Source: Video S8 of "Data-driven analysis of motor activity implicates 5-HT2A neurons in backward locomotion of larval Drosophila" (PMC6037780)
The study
The authors image calcium in the isolated central nervous system of third-instar larvae, which produces fictive motor patterns without body or sensory feedback. They sort the activity into patterns with a pre-trained image network and unsupervised clustering, and study serotonin-related neurons.

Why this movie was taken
To record serotonergic neurons during fictive locomotion. trh-GAL4 drives the calcium sensor GCaMP6f in these neurons (brighter when calcium rises). (a) Grayscale spinning-disc movie, CNS dorsal side up; 2 z planes, 420 ms per volume; printed clock 0 to 249 s; 12.6x speed; scale bar 100 µm. (b) Scrolling plots from -21 to +21 s around 0 s. Top: normalised fluorescence rise in segments T2 to A7, the higher of left and right (the axis reads "aCC MNs", although the genotype is trh>GCaMP6f). Middle: maximum ΔF/F within the regions measured. Bottom: assigned label: AT anterior burst, BW backward wave, FW forward wave, PT posterior burst, QS quiescent, UL unlabelled.

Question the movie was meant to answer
When and where are serotonergic neurons active, and does their activity differ between motor patterns?

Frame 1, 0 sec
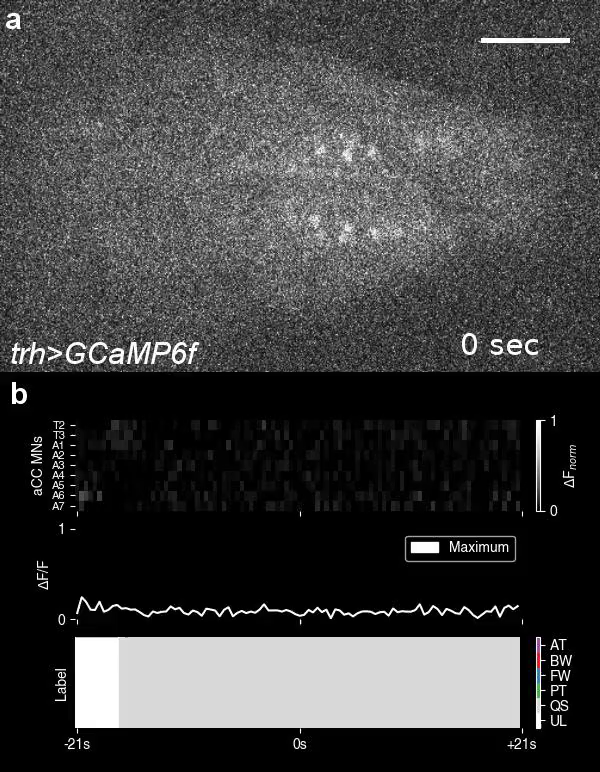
The filmed system is the isolated larval central nervous system, with neurons marked by trh-GAL4 reporting their own calcium. Most should make serotonin using tryptophan hydroxylase, the enzyme encoded by trh. In other work, serotonergic neurons form bilateral groups of about two cells per side in most segments, and trh-GAL4 also marks some serotonin-negative cells in the thoracic and posterior abdominal cord [PMC3474743], so a single bright cell need not be serotonergic. Their processes probably release serotonin broadly into the neuropil and adjust the excitability of motor circuits. With muscles and sensory feedback removed, the central circuits can still generate fictive patterns: forward waves travel from posterior to anterior segments, backward waves do the reverse, and bursts stay at either end. The experiment asks whether these neurons join the patterns segment by segment, fire together as a global modulatory signal, or act independently.

At present the population is at rest. A few probable cell bodies stand out in two rows flanking the midline of the tapering cord, but this dim signal may be only resting GCaMP6f fluorescence. Maximum ΔF/F stays near 0.1, and segments T2 to A7 show scattered flickers without a travelling sequence, probably mostly noise. The classifier accordingly calls almost the whole 42 s window quiescent, after a short unlabelled stretch. Calcium silence does not exclude sparse spiking or low tonic serotonin release, which this sensor could miss.

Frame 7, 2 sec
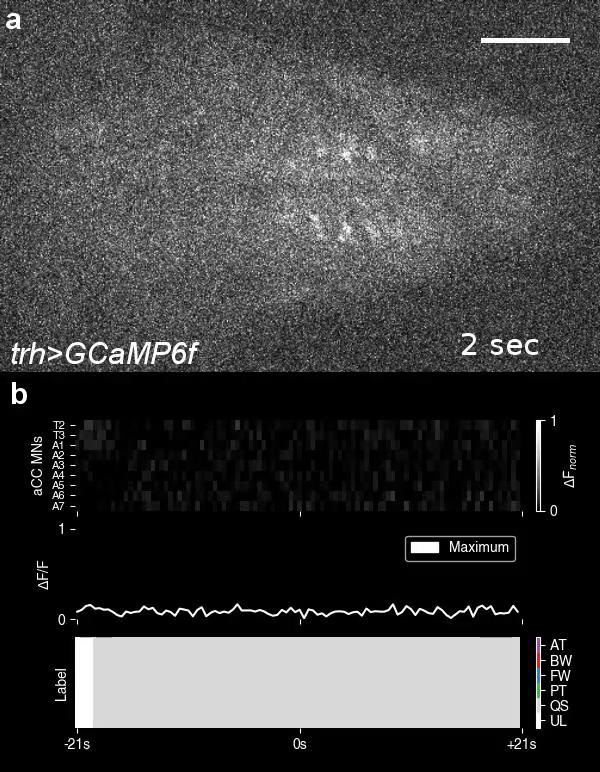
The serotonergic neurons stay at rest over these two seconds, with no calcium rise in any segment. The same few probable cell bodies on each side of the midline remain faintly visible, varying no more than the noise between neighbouring volumes. Their steady signal supports the earlier reading of baseline GCaMP6f fluorescence rather than firing. GCaMP6f responds within a fraction of a second, so a strong burst should have appeared at this sampling rate; sparse or single spikes could still be missed.

Maximum ΔF/F stays near 0.1, and the scrolling window adds only quiescent time, so the measured segments remain quiet to about 23 s on the clock. One refinement to the first note: a faint elevation shared by T2 to A1, more than 15 s before time zero, lasts several samples and could be weak anterior activity or residual calcium rather than pure noise. It does not travel along the cord.

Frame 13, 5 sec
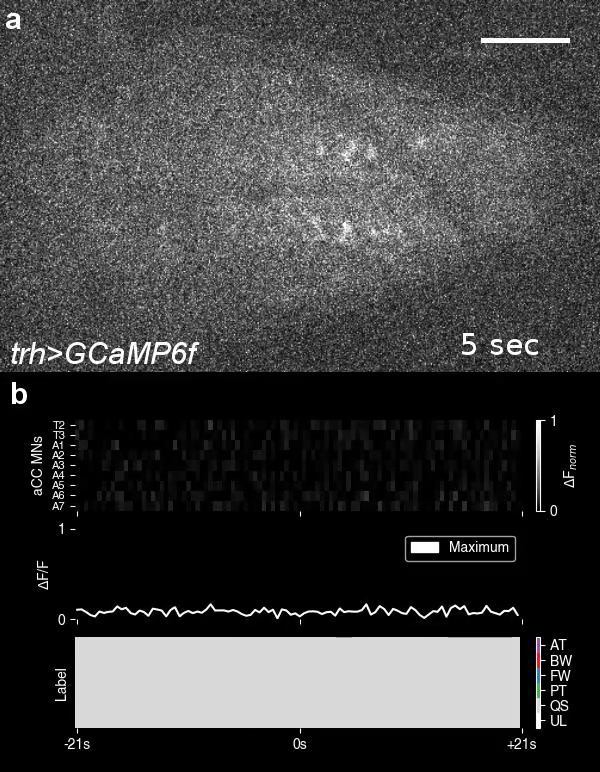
The serotonergic neurons remain at rest, and no segment shows a calcium rise that outlasts the noise. The same probable cell bodies stay faintly visible on both sides of the midline, with no brightening passing from one segment to the next. The weak T2 to A1 elevation has now scrolled out of the window and has not recurred, so it was at most a brief, isolated event.

The whole 42 s window is now labelled quiescent, with maximum ΔF/F still near 0.1, so the measured segments stay quiet to about 26 s on the clock. In other isolated larval preparations, a fictive backward wave lasts about 5 s and a forward wave about 11 s on average [PMC4637366], so a strongly recruiting one should have shown up here. Only trh neurons carry the sensor, however, so "quiescent" describes this population. The motor circuits are probably idle too, but they could be active without recruiting these cells.

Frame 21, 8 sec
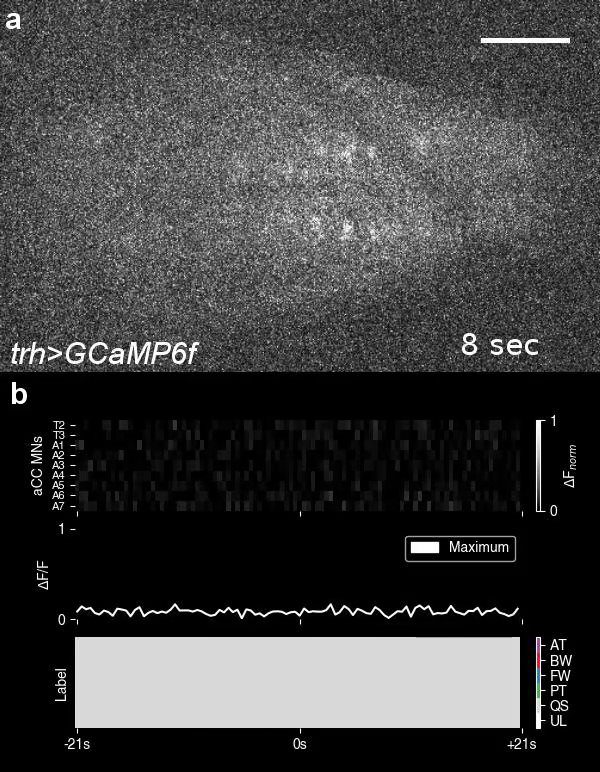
The serotonergic neurons stay at rest for another three seconds, with no calcium rise in any segment and no sequence along the cord. The same spots persist at matching positions on both sides of the midline, and their small fluctuations reverse between neighbouring volumes. This constancy strengthens the case that they are bilateral cell bodies seen by resting GCaMP6f fluorescence. Why these few stand out is unclear; they may express more sensor, hold more resting calcium or lie closer to focus.

The maximum ΔF/F near 0.1 should not be read as weak tonic firing, because taking the highest value among many regions lifts plain noise above zero. The isolated A6 and A7 flickers in the plot last about one sample and have no ordered partners in adjacent segments. The window remains entirely quiescent, extending the silence to about 29 s on the clock.

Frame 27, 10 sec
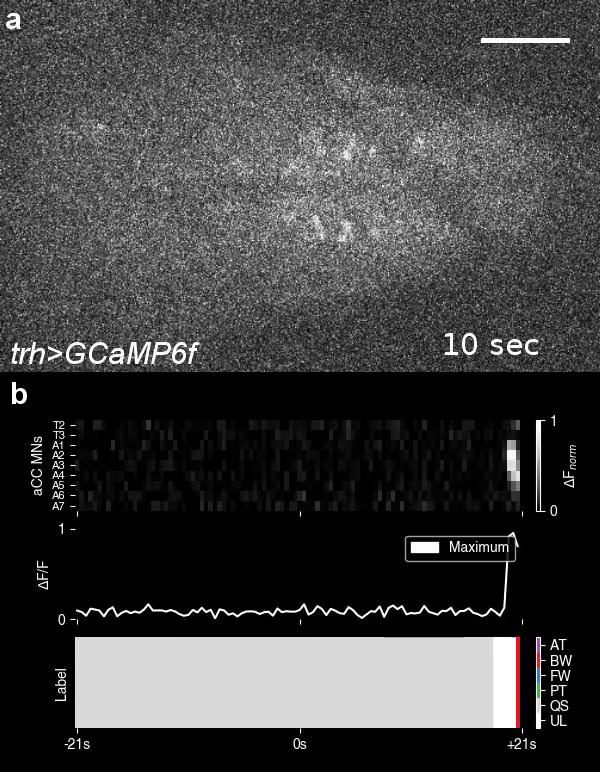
The serotonergic neurons are still at rest at 10 s, with the paired cell bodies unchanged beyond noise. The plots run ahead of the movie, though, and their leading edge shows the silence will end abruptly near 31 s. Within about one 420 ms volume, maximum ΔF/F jumps from 0.1 to over 0.9, far above any earlier flicker. Such a steep rise suggests these neurons receive strong, shared synaptic drive and fire a burst.

A1 to A4 rise almost together, strongest in A2 and A3, then the signal extends toward A4 and A5 as A1 weakens. That anterior-to-posterior drift fits the backward-wave label assigned in the third volume. Three volumes are too few to separate a travelling wave from a mid-abdominal burst that spreads, and scattered light between segments could exaggerate the synchrony. The unlabelled stretch starts before the calcium rise, so it probably reflects the classifier's time window rather than early firing.

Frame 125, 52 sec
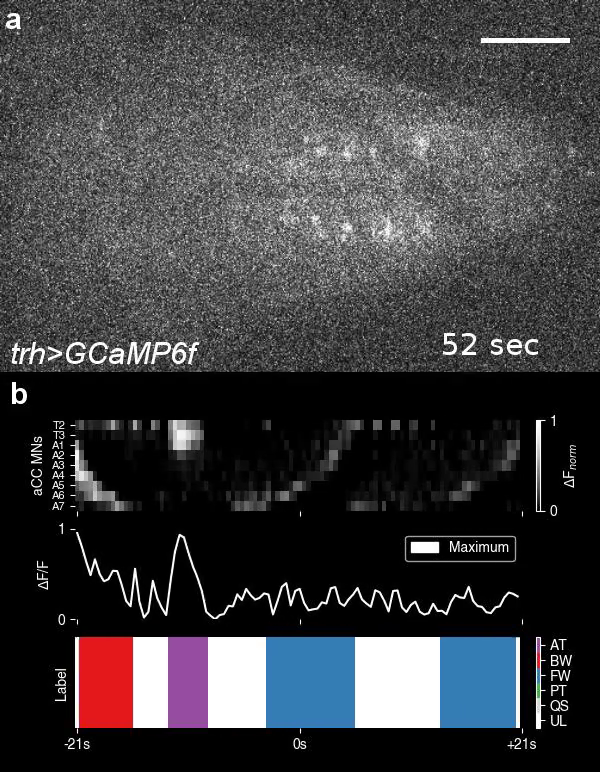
The serotonergic neurons have left rest and now follow the cord's patterned motor activity region by region, which argues against one uniform global signal. The plots settle the earlier doubt: the event at 31 s was a backward wave, nearly synchronous in A1 to A4 and then travelling to A7 in about 4 s. Near 41 s the anterior neurons and their processes brightened on both sides, matching a T2 to A1 burst, and the calcium outlasted it mainly on one side, to about 48 s. By 52 s a forward wave has reached paired spots near A5, midway to T2, where the plots bring it around 57 s.

A second mode fills the gaps between these patterns. From about 32 s a thoracic cluster on one side, with a process crossing the midline, stays active apart from a dip after the burst, and the terminal segments are active at 35 to 42 and 47 to 51 s. Both ends fall silent within about a second of the forward wave leaving A6. In other isolated preparations A6 and A7 show preparatory activity before forward waves [PMC10409504], so the wave probably ends a waiting state.

Maximum ΔF/F approaches 1 in the backward wave and anterior burst but only about 0.4 in the forward wave, suggesting weaker recruitment, though each pattern has few examples.

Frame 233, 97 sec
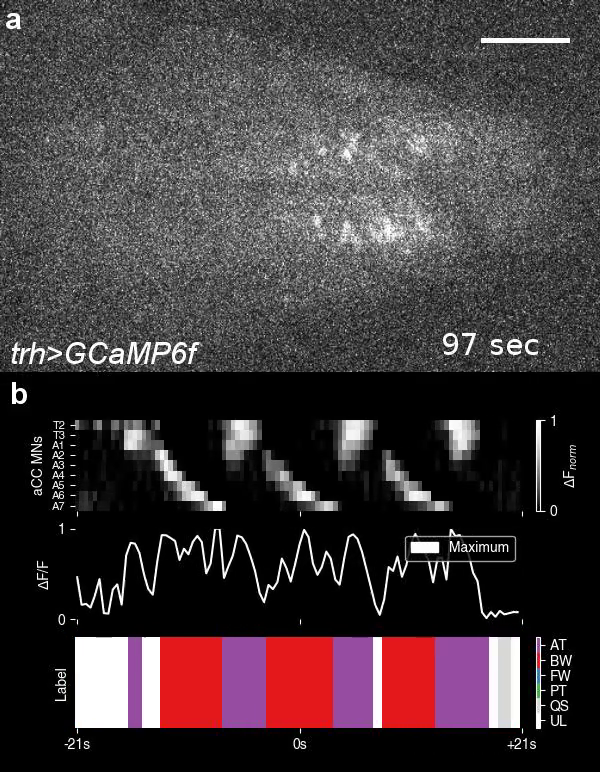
The serotonergic neurons have switched from weak forward waves, the last seen at about 65 to 73 s, to a strong bout that alternates anterior bursts with backward waves. Each burst (T2 to A1 or A2) gives way to activity moving down the abdomen, which reaches A7 5 to 6 s later, just as the next burst begins, giving a cycle of roughly 10 s. At 97 s the second wave is passing through the mid-abdominal neurons on both sides. Maximum ΔF/F repeatedly nears 1, supporting stronger recruitment than in forward waves, although this is still one preparation.

Before the bout, the same one-sided thoracic cluster and its midline-crossing process were active at about 58 to 67 and 75 to 84 s, together with the terminal segments. The first episode ended as a forward wave left A6; the second ran into the first burst, after which the cluster has stayed quiet. The two ends therefore probably share an idling state between waves.

The 91 to 93 s burst lights both sides but is somewhat brighter opposite the cluster. The backward waves show a similar bias, so the burst alone does not mark a turn, although asymmetric anterior activity often accompanies backward waves elsewhere and may be fictive turning [PMC4637366]. Such tight alternation suggests a shared rhythm, and the plots show it stopping abruptly near 115 s.

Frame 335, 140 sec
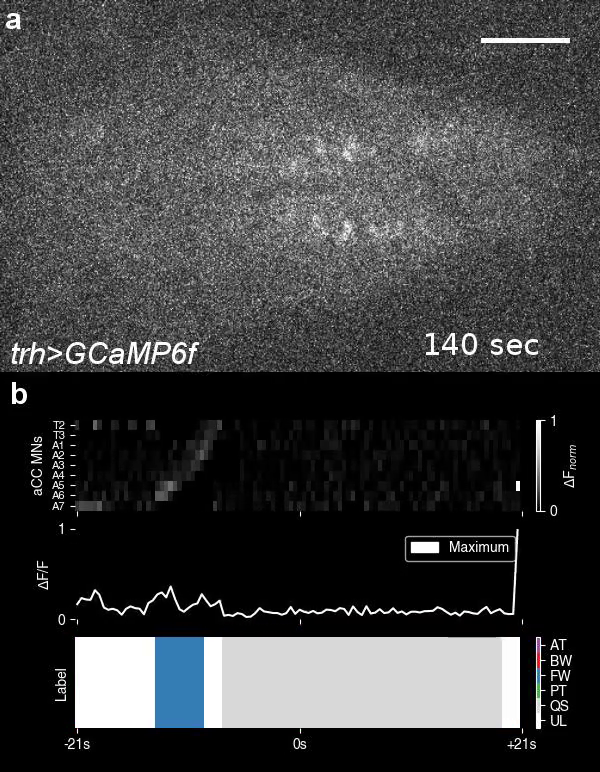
The serotonergic neurons have left the strong burst-and-wave bout, passed through one weak forward wave, and returned to rest. Calcium from the last burst lingered to about 118 s, mainly opposite the thoracic cluster. The cluster and its midline-crossing process then stayed active until about 128 s, while A7 and nearby terminal neurons stayed weakly raised from about 119 to 127 s. Both ends switched off as a forward wave left A6 at about 127 s on its way to T2 near 133 s. This order recurs from earlier forward waves, so the terminal activity is probably preparation for a wave rather than a failed start.

The wave's maximum ΔF/F stayed below 0.4, like the earlier forward waves, strengthening the link between this pattern and weaker recruitment, although fatigue after the bout could also contribute.

This time neither end resumed after the wave. By 140 s only the paired cell bodies stand out, at the positions seen at the start, so calcium has returned to near baseline. The silence lasts more than 25 s, suggesting that shared motor drive arrives in episodes. At the plots' leading edge, near 161 s, A5 alone jumps to the maximum. Unlike the onset at 31 s, its neighbours stay dark; one sample cannot separate local firing from an artefact.

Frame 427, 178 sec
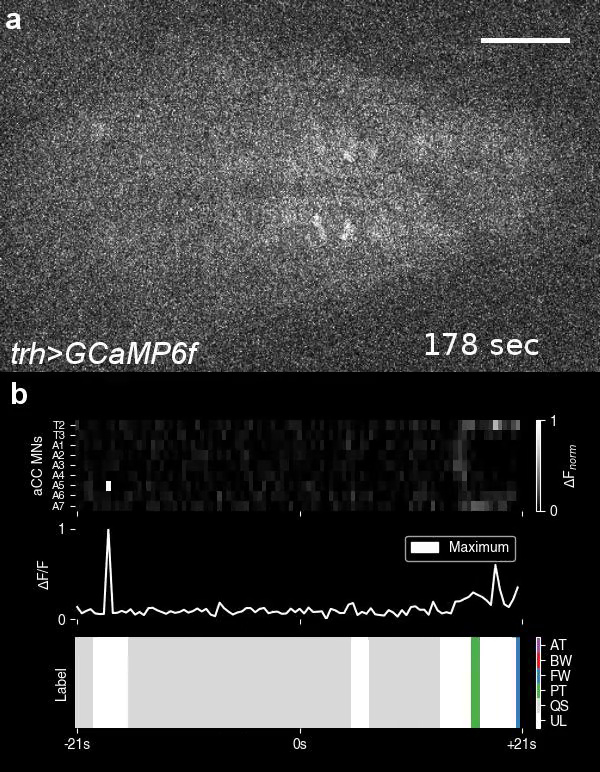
The serotonergic neurons have stayed at rest. By 178 s the paired cell bodies remain at their resting positions, their changes no larger than volume-to-volume noise. The A5 jump near 161 s was not neuronal: a small bright speck with a straight streak appears in a single volume, away from the resting cell bodies, and leaves no decaying tail such as GCaMP6f shows after every real burst here. It is probably a stray particle or camera hit. The unlabelled stretch of about 3 s around it supports the earlier idea that the classifier reads a time window.

Leaving that sample out, the plots put the silence at about one minute, from 133 to 193 s, supporting episodic drive. Activity then returns weakly: T3 to A5 rise together for about a second and fade as T2 and A6 to A7 brighten at opposite ends. The classifier briefly calls a posterior burst at about 195 s, but T2 is active as well. That pairing resembles the both-ends activity before the earlier forward waves, so the cord is probably re-entering its preparatory state. The forward label appears only at the leading edge, too early to judge.

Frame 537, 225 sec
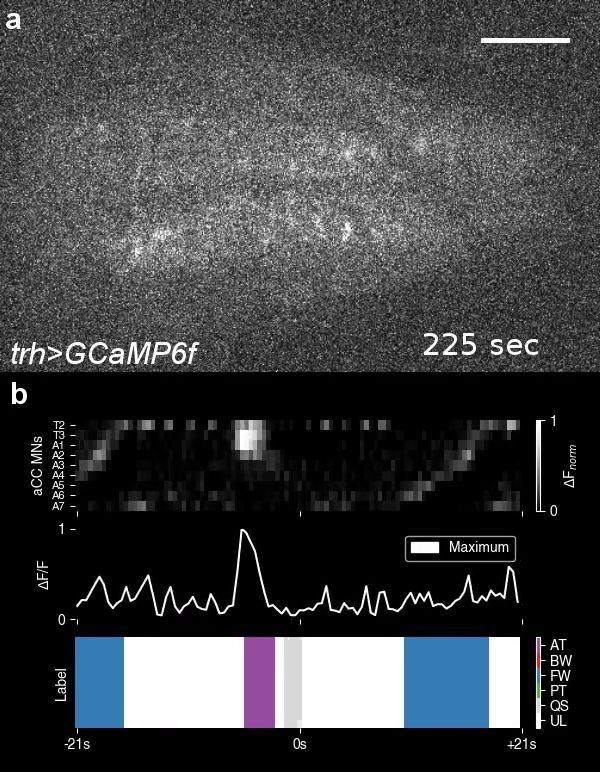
The serotonergic neurons have resumed weak forward waves, with one strong burst between them. The forward label at the leading edge proved right: a wave left A6 at about 201 s and reached T2 near 209 s, and the plots show another at about 235 to 242 s. Maximum ΔF/F reaches about 0.6 in the first wave and 0.5 in the second, above earlier forward waves but well below the burst, which nears 1. The first followed a minute of near-silence, so fatigue is an unlikely reason for their weakness.

The one-sided thoracic cluster and its midline-crossing process were active from about 195 s, switched off as the wave left A6, and came back from 208 s when it reached T2, with weak activity in the terminal segments both times. The side has not changed since the first episode, so one thoracic neuron or small group is probably involved, perhaps with its partner unlabelled or out of focus.

The T2 to A2 burst at about 220 s lights both sides, the cluster included, but calcium opposite the cluster is brighter and lasts longer, and dominates at 225 s. After the 41 s burst the other side lasted longer, so left and right drive can differ between bursts, possibly resembling fictive turning. Only a faint tail reaches A3 to A4, so an anterior burst need not release a full backward wave.

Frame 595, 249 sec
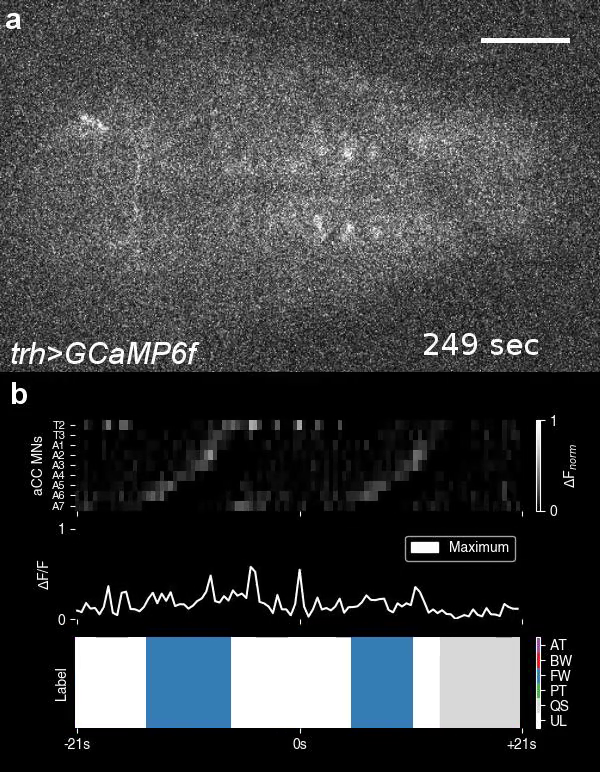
The serotonergic neurons have completed one weak forward wave and are now between waves, with the one-sided thoracic cluster active again. The cluster had come back at about 226 s after the burst, fell silent as the wave left A6 at about 235 s, and returned at about 244 s once the wave had lit both rows of mid-abdominal neurons and reached T2 near 242 s. By 249 s the abdominal cell bodies are back at rest, while the cluster and its midline-crossing process stay bright and match the T2 spikes in the plots. T2 firing reaches about 0.6, whereas the wave itself peaks near 0.5 in A2.

This is the same side and the same structure as in every earlier interval between waves, and it also fired during the 220 s burst. It is therefore a recurring between-wave activity, not evidence of a turn to that side. The terminal segments are weakly active with it, at about 227 to 234 s and again from 244 s. All five forward waves filmed so far switched both ends off as they left A6, which probably reflects inhibition by the wave circuit or loss of a shared preparatory drive; the movie cannot separate these.

The plots show a further wave from about 254 to 262 s, peaking near 0.35, then quiescence. Across this preparation, serotonergic recruitment is segmental and strongest in backward waves and anterior bursts.

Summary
Neurons marked by trh-GAL4, mostly serotonergic, follow motor-like patterns that the isolated cord generates without muscles or sensory feedback. They rested until 31 s, when A1 to A4 rose almost together and a backward wave ran to A7. An anterior burst followed near 41 s, then weak forward waves at about 50 to 57 and 65 to 73 s. From about 82 to 113 s, four anterior bursts (T2 to A1 or A2) alternated with three backward waves in a cycle of roughly 10 s. A weak forward wave at 127 to 133 s gave way to about a minute of near-silence, broken only by an imaging artefact in A5. Activity resumed near 193 s with forward waves at 200 to 209, 235 to 242 and, in the plots' look-ahead, 254 to 262 s, and a burst at 220 s. In most gaps around these patterns, a thoracic cluster on one side and the terminal segments were active together. The drive is therefore probably episodic, arriving segment by segment.

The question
The movie answers it partly. It shows when and where these neurons are active: T2 to A2 in anterior bursts, successive segments in opposite orders in backward and forward waves, and both ends between waves. The plots at 52 s show three patterns together; 0, 8 and 178 s show rest. Recruitment differs: maximum ΔF/F nears 1 in four backward waves and most of six anterior bursts, but only about 0.35 to 0.6 in six forward waves. In two of the paper's motor neuron movies, the normalised rise in forward waves is about 0.8 to 1.2 times that in backward waves, against about 0.35 here, so the weakness is probably not a general property of forward waves. Posterior bursts are too few to judge. This is one preparation, without an independent motor recording: the labels appear to come from the same signal, so they cannot prove coupling to motor output.

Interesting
1. The thoracic cluster and terminal segments are active together before forward waves and switch off within about a second of the wave leaving A6, in all five filmed waves (51, 67, 128, 201 and 235 s). Known preparatory activity in A6 and A7 [PMC10409504] could explain the posterior half; the thoracic half is unexplained. I am confident of the timing. Silencing either end while recording motor neurons would test whether it prepares the wave.

2. The cluster is always on the same side, with a process crossing the midline. This could be one neuron whose partner is unlabelled or out of focus, and trh-GAL4 marks some serotonin-negative thoracic cells [PMC3474743]. Serotonin staining after imaging would test it. Separately, calcium after the 41 s burst lasts longer on the cluster's side and after the 220 s burst on the other, which may be turning-like drive; confidence is moderate.

3. Bursts and backward waves lock together at 82 to 113 s, yet the 41 and 220 s bursts launched no full wave. Coupling may depend on circuit state, perhaps on serotonin itself; that is speculative. Serotonin receptor blockers or silencing trh neurons, with motor neuron imaging, would test it.

